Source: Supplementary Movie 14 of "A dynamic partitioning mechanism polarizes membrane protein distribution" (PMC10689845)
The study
The authors image fluorescently tagged proteins attached to the plasma membrane in living Dictyostelium, macrophage-like and neutrophil-like cells, and ask how their distribution relates to signalling activity.

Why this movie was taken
It is a global stimulation test in RAW 264.7 mouse macrophage-like cells. The cells express R(+8)-Pre, a short, positively charged peptide with a prenyl lipid anchor (GFP-tagged), and PHAkt, a sensor that binds the lipid PIP3 (mCherry-tagged). The C5a receptor agonist FKP-(D-Cha)-Cha-r (10 µM final) is added to the whole well after 4-5 min of imaging; a label reads "+C5aR agonist". Confocal images, 12 s per frame. The same field is shown in two panels: green on the left, magenta on the right. The channels are not labelled in the frames seen; from the tags, green should be R(+8)-Pre and magenta PHAkt. Title cards introduce the examples ("Example #1"). The printed number is probably seconds. The length of the scale bar is not stated for the movie.

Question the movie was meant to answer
Where in the cell is each marker before and after the agonist is added, and does either distribution change over time?

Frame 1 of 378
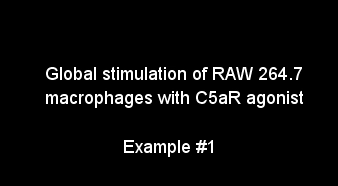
RAW 264.7 macrophages read complement fragment C5a through C5aR, a G-protein-coupled receptor on their surface. In leukocytes generally, an occupied C5aR activates Gi, and the freed Gβγ helps switch on PI3K, which converts PI(4,5)P2 in the inner leaflet of the plasma membrane to PIP3. PIP3 promotes Rac activity, actin assembly and protrusion. In RAW cells driven through another Gi receptor, PIP3 faded within minutes while receptors stayed active, which was traced to Gβγ leaving the plasma membrane rather than to receptor shutdown or phosphatases [PMC9935898]. PHAkt follows this step: it should sit in the cytosol when PIP3 is low and move to the membrane where PIP3 rises, although Akt's PH domain also binds PI(3,4)P2 [PMC8355319].

R(+8)-Pre probes a different property. Its prenyl chain inserts into the bilayer, while its positive charges are drawn to anionic inner-leaflet lipids such as phosphatidylserine and phosphoinositides, so its membrane binding should depend partly on negative surface charge. If activation lowers that charge, the peptide would probably leave the membrane as PHAkt arrives; if its anchor dominates, it should stay. Adding agonist to the whole well engages receptors all around each cell, so this tests a cell-wide response rather than steering by a gradient.

Only the title card for the first example is shown, with no cells yet, so the resting distribution of either marker is still unknown.

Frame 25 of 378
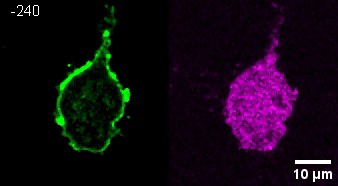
The unstimulated macrophage keeps R(+8)-Pre on its plasma membrane and PHAkt in its interior, the pattern expected when the inner leaflet is strongly anionic and PIP3 is low. The clock reads -240, probably four minutes before agonist. R(+8)-Pre outlines the cell body and the thin process extending from one end, leaving only a faint, grainy internal pool, less than a tenth as bright as the outline. PHAkt fills the cell body with no continuous rim, so little PIP3 is available to hold it at the surface. Its clearest small dim patch coincides with a faint R(+8)-Pre-positive body, so it is probably an endosome or similar compartment that carries some of the peptide and excludes PHAkt.

R(+8)-Pre is not uniform around the edge: one flank near the process and a few knobs are brighter. Those knobs may be membrane folds or ruffles that stack more bilayer, rather than patches of higher charge; PHAkt also fills the largest one, which fits a small cytoplasm-filled protrusion. This single time point sets the baseline but cannot show whether it is steady.

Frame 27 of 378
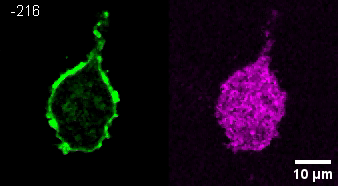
The unstimulated macrophage keeps remodelling its edge while its surface chemistry looks steady: R(+8)-Pre stays on the plasma membrane and PHAkt stays in the cytosol, with no continuous rim to suggest a rise in PIP3. The clock advances 24 over two frames, confirming that it counts seconds.

At the end opposite the process, a small R(+8)-Pre-rich spot grows into a ruffled tuft, while the indentation on the neighbouring side smooths out. PHAkt extends into the tuft only faintly, so it is probably a fold of extra membrane built by basal actin turnover, without detectable PIP3 enrichment. The thin process becomes kinked and shows less of its length, either by retracting or by leaving the focal plane.

The bright flank and the two largest knobs persist, so R(+8)-Pre's unevenness lasts at least 24 s. Such local fluctuations must be discounted when judging a response to agonist.

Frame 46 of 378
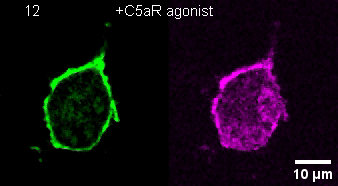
The macrophage has switched on PIP3 production within seconds of agonist addition. PHAkt stayed cytosolic through -24, but by 12 it forms a bright rim along the flank beside the process and down the adjoining side, while much of the interior dims. This fits recruitment of the existing cytosolic pool, probably as C5aR-Gi signalling activates PI3K.

The response is already uneven, with weaker PHAkt on the opposite side despite agonist being added to the whole well. Agonist may have reached one side first, or that flank may have been primed, since R(+8)-Pre was already rich there. Stacked membrane could strengthen both signals, but it would not explain the new PHAkt contrast.

R(+8)-Pre remains on the membrane, including where PHAkt is strongest, so PIP3 has risen without obvious early loss of the peptide. Many small surface knobs have smoothed, and a thin flap lies along the weaker side, suggesting cortical actin is reorganising too. The detached-looking trace beyond the cell predates agonist, so it is not part of the response.

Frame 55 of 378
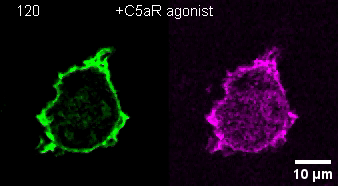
The macrophage turns an initially lopsided PIP3 response into one around its whole edge and begins to spread and ruffle. PHAkt reaches the weaker side by 24-48 s, so the early asymmetry was mainly a delay. By 120 s its rim is thinner along the first-responding flank and strongest at protrusions, but the cytosol has not refilled: interior PHAkt stays at about half its resting brightness from 36 to 120 s. The sensor therefore stays largely on the membrane and is being redistributed along it, rather than released as it would be if PIP3 were already falling overall.

Ruffles build from about 72 s, after PIP3 rises, consistent with Rac-driven actin assembly, and the cell body's cross-section widens by roughly a fifth by about 100 s, as a cell spreading over its substrate would. The edge between two protruding regions indents, and the thin process shortens before a looped tuft grows at its base. A round area poor in both markers appears inside the end near the process by about 72-84 s, probably a vacuole formed or moved into the focal plane.

R(+8)-Pre stays on the membrane without an internal rise, arguing against wholesale release, though display saturation could hide modest loss. Its thinning along the flank and brightness in tufts may simply follow membrane folding and spreading. The trace I called detached now joins a growing tuft, so it may be a cell process previously out of focus.

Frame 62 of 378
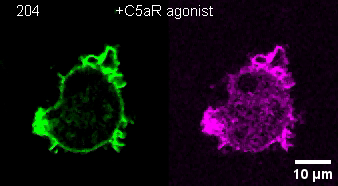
The macrophage now gathers its PIP3 response into a few ruffling sites, although most of its PHAkt is still off the cytosol: the interior remains at about half its resting brightness, so total PIP3-bound sensor has hardly fallen. PHAkt weakens along the smooth edges but is strong in folds, most of all where a side knob and the folds beside it thicken from about 168 s and gather into a dense mass by 192-204 s. This probably reflects local feedback between PI3K, Rac and actin favouring some sites over others, although stacked membrane adds to the brightness.

At the opposite end, the cell raises membrane walls around two gaps. Both markers line them and PHAkt is absent inside, suggesting extracellular fluid in macropinocytic-like cups; none is seen to be internalised. The dark area in the nearby cytoplasm excludes both markers and was there before these walls rose, so it is more likely a vacuole than a newly sealed cup.

R(+8)-Pre thins along smooth edges and brightens with PHAkt in folds, without an internal rise. That favours membrane gathering and spreading, perhaps with lateral redistribution, over release into the cytosol.

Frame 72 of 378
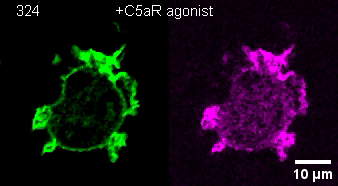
The macrophage keeps renewing its PIP3-rich ruffles more than five minutes after agonist, rather than returning to rest. Its dense side knob opens into arms by 228-240 s, then folds up and becomes a small ring by 324 s. Both markers weaken as it unfolds and brighten as it gathers, so stacked membrane accounts for at least part of its strong PHAkt signal.

The response is not fixed to the earlier sites. A fragment beside a smooth flank at 240 s connects to the cell by 264 s, branches, and becomes a wall along that flank by 324 s, probably a sheet rising through the focal plane. PHAkt is stronger on this wall than on the cell edge behind it, suggesting local PI3K-Rac-actin feedback can start new ruffles. PHAkt-rich ruffle now covers more of the edge than it did at 204 s, and the cytosol is still half empty of PHAkt.

R(+8)-Pre remains continuous on smooth membrane, though roughly a third dimmer there than before agonist, and does not build up inside. That fits membrane drawn out over a wider cell with many folds. The dark cytoplasmic area stays in place through 312 s and is only veiled by 324 s as ruffles thicken above that end, so it has probably shifted partly out of focus rather than emptied; no cup uptake is evident.

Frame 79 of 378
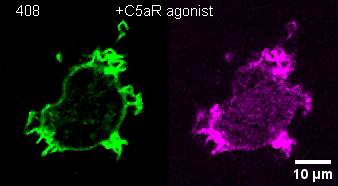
The macrophage is sustaining its PIP3-rich ruffling nearly seven minutes after agonist, while redistributing it among sites. The ringed side knob opens after 336 s as the cell body broadens into its base; by 384-408 s its folds and the neighbouring protrusion form one multi-armed ruffling margin. PHAkt is strong along much of that margin, consistent with local PI3K-Rac-actin activity supporting a broader protrusion, though folded membrane still adds signal.

The wall along the opposite flank is short-lived: it breaks into tufts by 348-360 s, leaving two looped projections with patchy PHAkt beside a smooth edge where PHAkt is weak. PIP3 thus remains tied to protrusions that turn over within a minute or two. Beyond the largest ruffle, a stalked loop carrying both markers becomes clearer at 396-408 s, probably a thin process extending or entering focus.

R(+8)-Pre follows these rearrangements and stays on smooth membrane, without a clear internal rise. The knob's ring disappears as its folds open, with no marked vesicle visibly left inside, so uptake remains unproven.

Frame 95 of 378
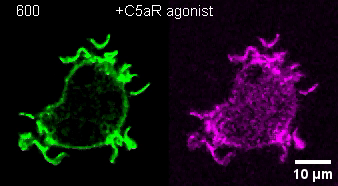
The macrophage keeps its PIP3-driven ruffling going to ten minutes after agonist, but the ruffles change from compact masses to thin sheets. They gather until about 504-528 s, when PHAkt-rich ruffle is at its most extensive, then open into long, curved ribbons by 600 s. PHAkt weakens as they open, but its ratio to R(+8)-Pre in the ruffles hardly falls and the cytosol is barely refilled, so less stacked membrane explains most of the dimming. Several ribbons look detached, most likely sheets joined to the cell outside the focal plane. By 444 s the earlier stalked loop has given way to a wall around a gap, so it too was probably a sheet edge.

The concave flank and opposite smooth edge barely move, so remodelling remains confined to the protruding corners.

R(+8)-Pre stays on smooth membrane and ribbons alike, with no general internal rise. A small ring lies just inside one ruffle base from 504 s onward, possibly a macropinosome, though its closure was not seen and an infolding remains possible. Near the narrow end the dark area is clear again by about 590 s, empty of both markers, so it is probably a lasting vacuole. A larger oval at the broad end is poor in R(+8)-Pre but still filled by PHAkt, which better fits the nucleus.

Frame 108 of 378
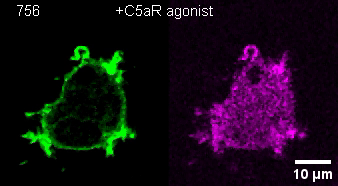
The macrophage's PIP3 response is now subsiding, and its protrusions shrink with it. The ribbons keep curling and unfolding until about 672 s: one beside the smooth flank coils by 648 s, straightens by 672 s and is gone by 708 s. By 756 s mostly short tufts remain at the corners, with a small curled loop at the narrow end. Meanwhile PHAkt becomes fainter in most protrusions and the cytosol refills a third or more of the way to its resting level, as expected if falling PIP3 releases the sensor. PI3K output is probably dropping; in RAW cells driven by another Gi receptor, Gβγ moved off the plasma membrane while receptors stayed active [PMC9935898]. Less PIP3 may weaken support for Rac-driven actin, although blocking PI3K hardly changed ruffling in other macrophages [PMC8355319], so protrusion may also be declining on its own. Some sheets may simply have left focus, but that would not explain the fuller interior.

The response is not over, because PHAkt still marks the loop and a few tufts. R(+8)-Pre stays on the membrane throughout, without a clear internal gain, so neither the rise nor the decline of PIP3 visibly displaces it. The small ring inside the ruffle base is lost by 708 s, leaving uptake unproven; the vacuole-like dark area near the narrow end persists.

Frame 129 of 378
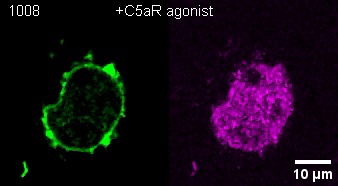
The macrophage has largely ended its PIP3 response and is withdrawing its ruffles, returning to a smoother, rounded outline about 17 minutes after agonist. Its corner tufts shorten from about 792 s into compact knobs, while the concave flank persists. PHAkt now fills the cytosol with no continuous rim, and the remaining R(+8)-Pre-rich knobs are no brighter for PHAkt than the nearby cytoplasm. They are therefore probably folded membrane with little PIP3, much like the knobs before stimulation.

Shutdown is not simultaneous everywhere. The loop at the narrow end unfolds into a stalk by 888 s, hooks over at 924 s and is reduced to a tuft by 960 s. PHAkt marks the stalk and a strand beside the smooth flank, so some PIP3 probably lingers in late protrusions; the strand is likely a sheet edge crossing the focal plane.

R(+8)-Pre still outlines the whole cell without a clear internal gain, so its membrane binding outlasts the main rise and fall of PIP3.

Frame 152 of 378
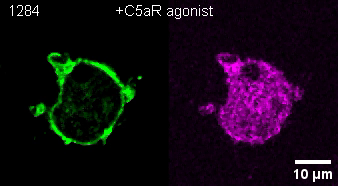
The macrophage begins a new, local round of ruffling about 18 minutes after agonist without repeating the cell-wide PIP3 response. PHAkt keeps filling the cytosol and forms no continuous rim. A knob at one corner of the concave flank sends out a spike by 1188 s, widens into a folded base by 1236 s and curls into a loop by 1284 s. PHAkt brightens in that base and marks the loop, so PI3K is probably active there again, although folding adds signal. On the opposite side, a stalked loop seen at 1152 s collapses into a compact tuft by 1284 s, with only modest PHAkt. My earlier account of a return toward rest was therefore too simple: the global response ended, but local ruffling resumed, either from basal activity or from agonist still present.

The R(+8)-Pre-rich knob on the far flank flattens into a thick band without a matching PHAkt band, so the peptide's local abundance need not follow PIP3. It still outlines the cell, with no clear internal gain.

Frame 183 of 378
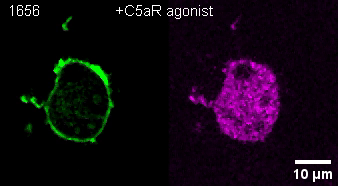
The macrophage lets its second round of ruffling die down and settles into a more compact outline, with only local protrusions still forming nearly 28 minutes after agonist. The loop at the corner of the concave flank folds into a dense knob by 1404 s, briefly reopens as a small loop at 1536 s, then shrinks to a tuft. The far-flank knob narrows to a spike and is withdrawn by 1596 s, while the concave flank straightens. The cell body, which had stayed wider since the agonist, narrows to about its resting cross-section by 1632 s. PHAkt remains cytosolic with no continuous rim, so PIP3 stays low over most of the membrane.

At the other corner, a thin process appears by 1596 s and is kinked by 1656 s. PHAkt is strong for such a thin structure, suggesting locally raised PIP3, probably from basal or residual PI3K activity.

R(+8)-Pre's thick far-flank band persists without a PHAkt counterpart, probably as folded membrane. Faint round R(+8)-Pre bodies inside seem to match some PHAkt-poor spots, consistent with endosomes; similar bodies were present before agonist, so they need not be a product of the ruffling. The vacuole-like area near the narrow end, empty of both markers, is still there.

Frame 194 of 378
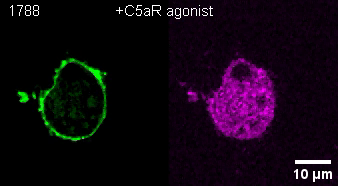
The macrophage stays in its low-PIP3 state nearly 30 minutes after agonist, with remodelling confined to one process and the flank beside it. The kinked process straightens by 1704 s, seems to separate from the cell by 1728 s, and its outer part curls into a compact hook by 1764-1788 s. It is probably still joined out of focus, since small fragments bridge the gap. PHAkt still marks the hook, so some PIP3 may persist there, although curled membrane adds signal.

The flank above its base indents again as the corner's R(+8)-Pre-rich knob breaks into small bumps, and the membrane at the base thickens. PHAkt forms no matching bright rim, so this favours cortical or membrane folding changes over renewed PIP3 production.

Near the narrow end, the round area lacking both markers persists, as it has for most of the time since the first minutes after agonist. That stability, and its lack of PHAkt when the likely nucleus kept the sensor, make a long-lived vacuole the best reading. R(+8)-Pre otherwise stays on the plasma membrane, without a clear internal gain.

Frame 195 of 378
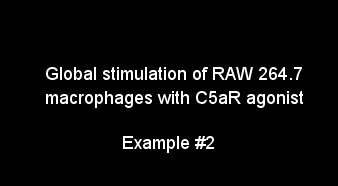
The first macrophage's record ends here, and a title card introduces a second example, so no cell is visible and nothing new can be said about either marker. Over about half an hour, that first cell raised PIP3 within seconds of agonist, spread and gathered the signal into ruffles within minutes, and had largely returned PHAkt to the cytosol by about 17 minutes, with only local ruffling afterwards. R(+8)-Pre stayed on the plasma membrane throughout: smooth stretches dimmed by about a third while the cell was ruffling and partly recovered later, but the interior never brightened. Agonist signalling therefore did not visibly strip the peptide from the surface in that cell, although a modest loss could have gone unnoticed.

A second cell tests which of these features are general. A fast, cell-wide PHAkt rise that later subsides, with R(+8)-Pre retained, would support a shared receptor response. The initial lopsidedness, the ruffle sites and the late second round may instead be peculiar to the first cell's shape and resting state.

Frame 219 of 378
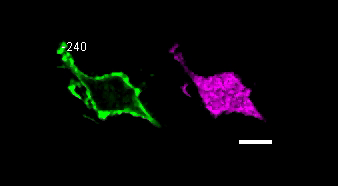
The second macrophage, also unstimulated at -240, rests much as the first did: R(+8)-Pre is on the plasma membrane and PHAkt fills the cytosol with no continuous rim, so the inner leaflet is probably anionic while PIP3 is low over most of the surface. R(+8)-Pre traces the angular body and both tapering processes, leaving only a faint, grainy internal pool. PHAkt's mottling probably reflects organelles that exclude it.

Basal ruffling is already under way. On the flank near the longer, knobbly process, an R(+8)-Pre-lined loop encloses a gap without PHAkt, probably extracellular fluid behind a raised sheet. PHAkt marks mainly the loop's outer arc, so some local PIP3 may exist before agonist, although cytoplasm within the fold could also explain it. Faint R(+8)-Pre strands outside the cell lack detectable PHAkt and may be retraction fibres too thin to hold much cytosol.

A response to agonist must therefore appear as new PHAkt along the smooth edges, not just in this loop.

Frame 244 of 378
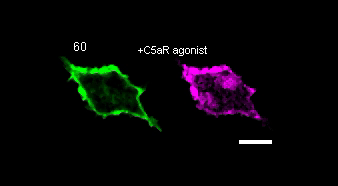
The second macrophage repeats the fast PIP3 response: PHAkt is cytosolic up to the addition, but by 12 it lines nearly the whole edge, smooth stretches included, and the interior falls to about a third of its resting brightness, then lower still. This supports a shared receptor response, probably C5aR-driven PI3K activation. The rim is more complete than the first cell's at the same time, so that cell's early delay on one side was probably not a general feature.

By 60, PHAkt concentrates in thickened margins around the base of the longer process, including the flank where the basal loop had collapsed before agonist, and weakens along the opposite edge. PI3K-Rac feedback may be starting there, though folding adds signal. A rounded internal patch keeps PHAkt and is poor in R(+8)-Pre, so it is probably the nucleus, whose pool exchanges slowly.

The longer process was already shortening before agonist, so its withdrawal did not begin as a response.

R(+8)-Pre keeps outlining the cell, thickening with PHAkt around the process and thinning along the smoother edges from about 36. Its cytoplasmic haze nearly doubles at 12 and stays up to 60, mainly outside the likely nucleus, though it remains faint beside the outline. The haze rises before the outline thins. A small release to the cytosol or endomembranes is possible, and so is more membrane entering view above or below the focal plane.

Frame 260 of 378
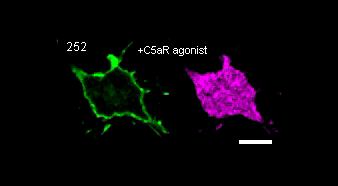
The second macrophage shuts off its cell-wide PIP3 response within about four minutes, far sooner than the first cell, so the rapid rise is shared but its duration varies. PHAkt's rim thins and breaks up between 96 and 156 while the cytosol refills, reaching half recovery at about 168; by 192 the cell body is nearly uniform, and by 252 it is close to its resting brightness. PI3K output has probably fallen, as it did through loss of Gβγ from the membrane in RAW cells driven by another Gi receptor [PMC9935898]. The rounded internal patch fades into this refilled background, which fits a nuclear pool that stood out only while the cytosol was depleted.

Protrusion peaks later than the rim: a broad, PHAkt-rich ruffle rises from one flank by 120, narrows by 192, hooks over by 216 and shortens to a knob by 252, where PHAkt is no brighter than the cytoplasm. Actin-driven shape change thus outlasts the global signal, and the cell body also stays about a quarter wider than before agonist. Separate pieces beside the cell carry both markers and then dim for PHAkt, probably sheet edges joined out of focus.

R(+8)-Pre's internal haze is back to its resting level by 108-120. Its outline persists but stays about a third dimmer on smooth edges than before agonist, as expected if a wider cell has unfolded its thick margins. The dimming outlasts the haze, so release into the cytosol does not readily account for it.

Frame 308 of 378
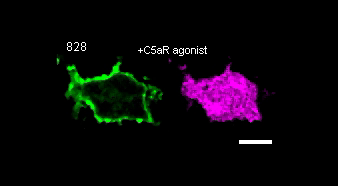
The second macrophage stays in its low-PIP3 state from about 4 to 14 minutes after agonist, yet it keeps reshaping its ends. PHAkt fills the cytosol with no continuous rim, so the cell-wide response does not return. One tapering process withdraws to a blunt corner by 444 s, and from 636 s that corner grows into a broad, ruffled protrusion, set off by an indentation that deepens by 732 s. PHAkt there is no brighter than in the cell body, so this protrusion is probably driven by basal Rac-actin activity or needs little PIP3. The process at the opposite end shortens more gradually.

The knob left by the earlier ruffle spreads into a thick R(+8)-Pre band by 444 s, then rises again as a stalk by 732 s. On another flank, a lacy R(+8)-Pre-lined ruffle gathers by 828 s with only faint PHAkt, as thin sheets holding little cytosol would show.

R(+8)-Pre still outlines the whole cell. Its haze inside the broad corner is probably membrane seen face-on or overlapping folds, since the rest of the interior shows no clear gain.

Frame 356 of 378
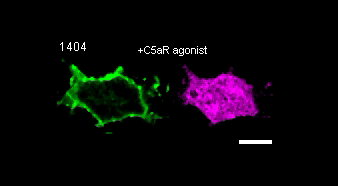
The second macrophage keeps its low global PIP3 state to about 23 minutes after agonist, but PIP3-rich ruffling returns locally. PHAkt fills the cytosol with no continuous rim. Beyond the broad ruffled corner, membrane pieces thicken from about 1068 s and carry strong PHAkt; the edge of the imaged field cuts them off, so their full shape is unknown. By 1164-1212 s a loop joined to that corner encloses a gap; by 1404 s the gap is gone, leaving webbed folds and a spike. PHAkt there rises to two to three times its earlier ratio to R(+8)-Pre and locally exceeds the cytosol, which folding alone would not explain, so PI3K is probably active locally. The first cell also ruffled anew at about this time, so I was probably wrong to suspect this was peculiar to it; basal activity and residual agonist remain possible causes.

A thin, PHAkt-marked process at another corner has shortened by 1308 s. A round PHAkt-poor spot lies near the ruffled corner by 1116 s and sharpens by 1404 s. It was there before the loop closed up and has no clear R(+8)-Pre outline, so it is probably a vacuole rather than fluid taken up from the loop.

R(+8)-Pre's thick band persists without matching PHAkt, and its outline stays intact with no clear internal gain.

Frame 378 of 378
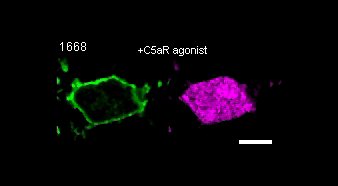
The second macrophage winds down its late local ruffling and ends, nearly 28 minutes after agonist, in a compact, low-PIP3 state, its body still somewhat broader than before agonist. PHAkt fills the cytosol with no continuous rim. The ruffled corner loses its spike by 1452 s and withdraws its webbed folds to a simple point by 1584 s, while the stalk on the R(+8)-Pre-rich band shrinks away and the band thins. Beyond that corner, pieces carrying both markers brighten until about 1584-1608 s, then dim, probably a last sheet edge with briefly raised PIP3. At the opposite end the margin thickens into small folds without matching PHAkt, so remodelling continues there with little PIP3. Branched R(+8)-Pre fragments appear near another shrinking corner with almost no PHAkt, as retraction fibres would.

The PHAkt-poor spot fades by 1584 s, so uptake remains unproven.

R(+8)-Pre still outlines the membrane without a lasting internal gain. In both cells, then, PHAkt came and went while the peptide stayed. Only this cell showed a brief, faint internal rise, as PHAkt peaked, so activation may have loosened a small fraction but did not lower surface charge enough for wholesale release; the lipid anchor may also help hold it.

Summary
Macrophages sense C5a through C5aR, a Gi-coupled receptor known from other leukocytes to activate PI3K. PI3K makes PIP3, which recruits PHAkt to the membrane and supports Rac-driven actin assembly. Before agonist (clock -240 to 0), both cells kept R(+8)-Pre on the plasma membrane and PHAkt in the cytosol, with some basal ruffling.

By 12 s, PHAkt lined the edge, lopsidedly in the first cell and almost completely in the second, while the interior dimmed. The first cell's rim spread around the edge by 24-48 s, then gathered into ruffles that were most extensive at about 300-530 s and persisted past 600 s. Its cytosolic PHAkt stayed near half the resting level for ten minutes, was half recovered only at about 800 s, and was largely back by 1008 s. The second cell's cytosol was half refilled by about 168 s; it lost its rim by about 192 s and its main ruffle by 252 s. Both cell bodies widened by roughly a fifth to a quarter within two minutes; the first returned to its resting width by the end, the second did not. Falling PI3K output probably ended both responses. In RAW cells driven by another Gi receptor, this came from Gβγ leaving the membrane rather than from receptor shutdown or phosphatases [PMC9935898]. Local PHAkt-marked ruffling returned at roughly 1070-1400 s without a cell-wide rim. R(+8)-Pre stayed on the membrane throughout.

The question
PHAkt clearly changes compartment: it is cytosolic before agonist (frames 25-27 and 219), on the membrane at 12 s (frames 46 and 240), then gathered into ruffles (frames 62-95), and cytosolic again (frames 129, 260 and 378) except in late local ruffles. R(+8)-Pre outlines the plasma membrane at every stage. Its outline on smooth edges dims by about a third as the cells ruffle and spread, and recovers partly. Its interior shows no rise in the first cell; in the second it nearly doubles from 12 to 60 s, to a level still far below the outline, then returns to rest by about 120 s. The movie therefore answers the question clearly for PHAkt and for R(+8)-Pre's overall retention. It answers only partly whether some R(+8)-Pre is briefly released or redistributes within the membrane, because folding, spreading and display saturation could hide or mimic modest changes, and there are just two cells without a vehicle control.

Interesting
First, both cells ruffled anew about 18-23 minutes after agonist, with local PHAkt but no cell-wide rim. PHAkt was raised relative to R(+8)-Pre in these ruffles, more strikingly in the second cell. PI3K-Rac feedback may be locally excitable, or residual agonist may drive it; PHAkt may also be reporting PI(3,4)P2, which Akt's PH domain binds [PMC8355319]. I am confident of the ruffling, less so of its cause, since basal ruffling preceded agonist. Vehicle controls, agonist washout and late PI3K inhibition would test this.

Second, PIP3-associated signal lasted about five times longer in the first cell, judged by half recovery of cytosolic PHAkt. Large ruffles may sustain PI3K, or receptor, Gβγ or phosphatase levels may differ. The difference is clear, but two cells cannot explain it. Many cells, with latrunculin to block ruffles or with Gβγ or phosphatase perturbation, would help.

Third, the second cell's R(+8)-Pre haze rose briefly just as PHAkt peaked, mainly outside the likely nucleus. A small, reversible release as surface charge falls is possible, but membrane above and below the focal plane could also add it. I am fairly confident of the rise and have low confidence in its cause. Unsaturated imaging of many cells, alongside an uncharged prenylated or transmembrane control, would separate these.

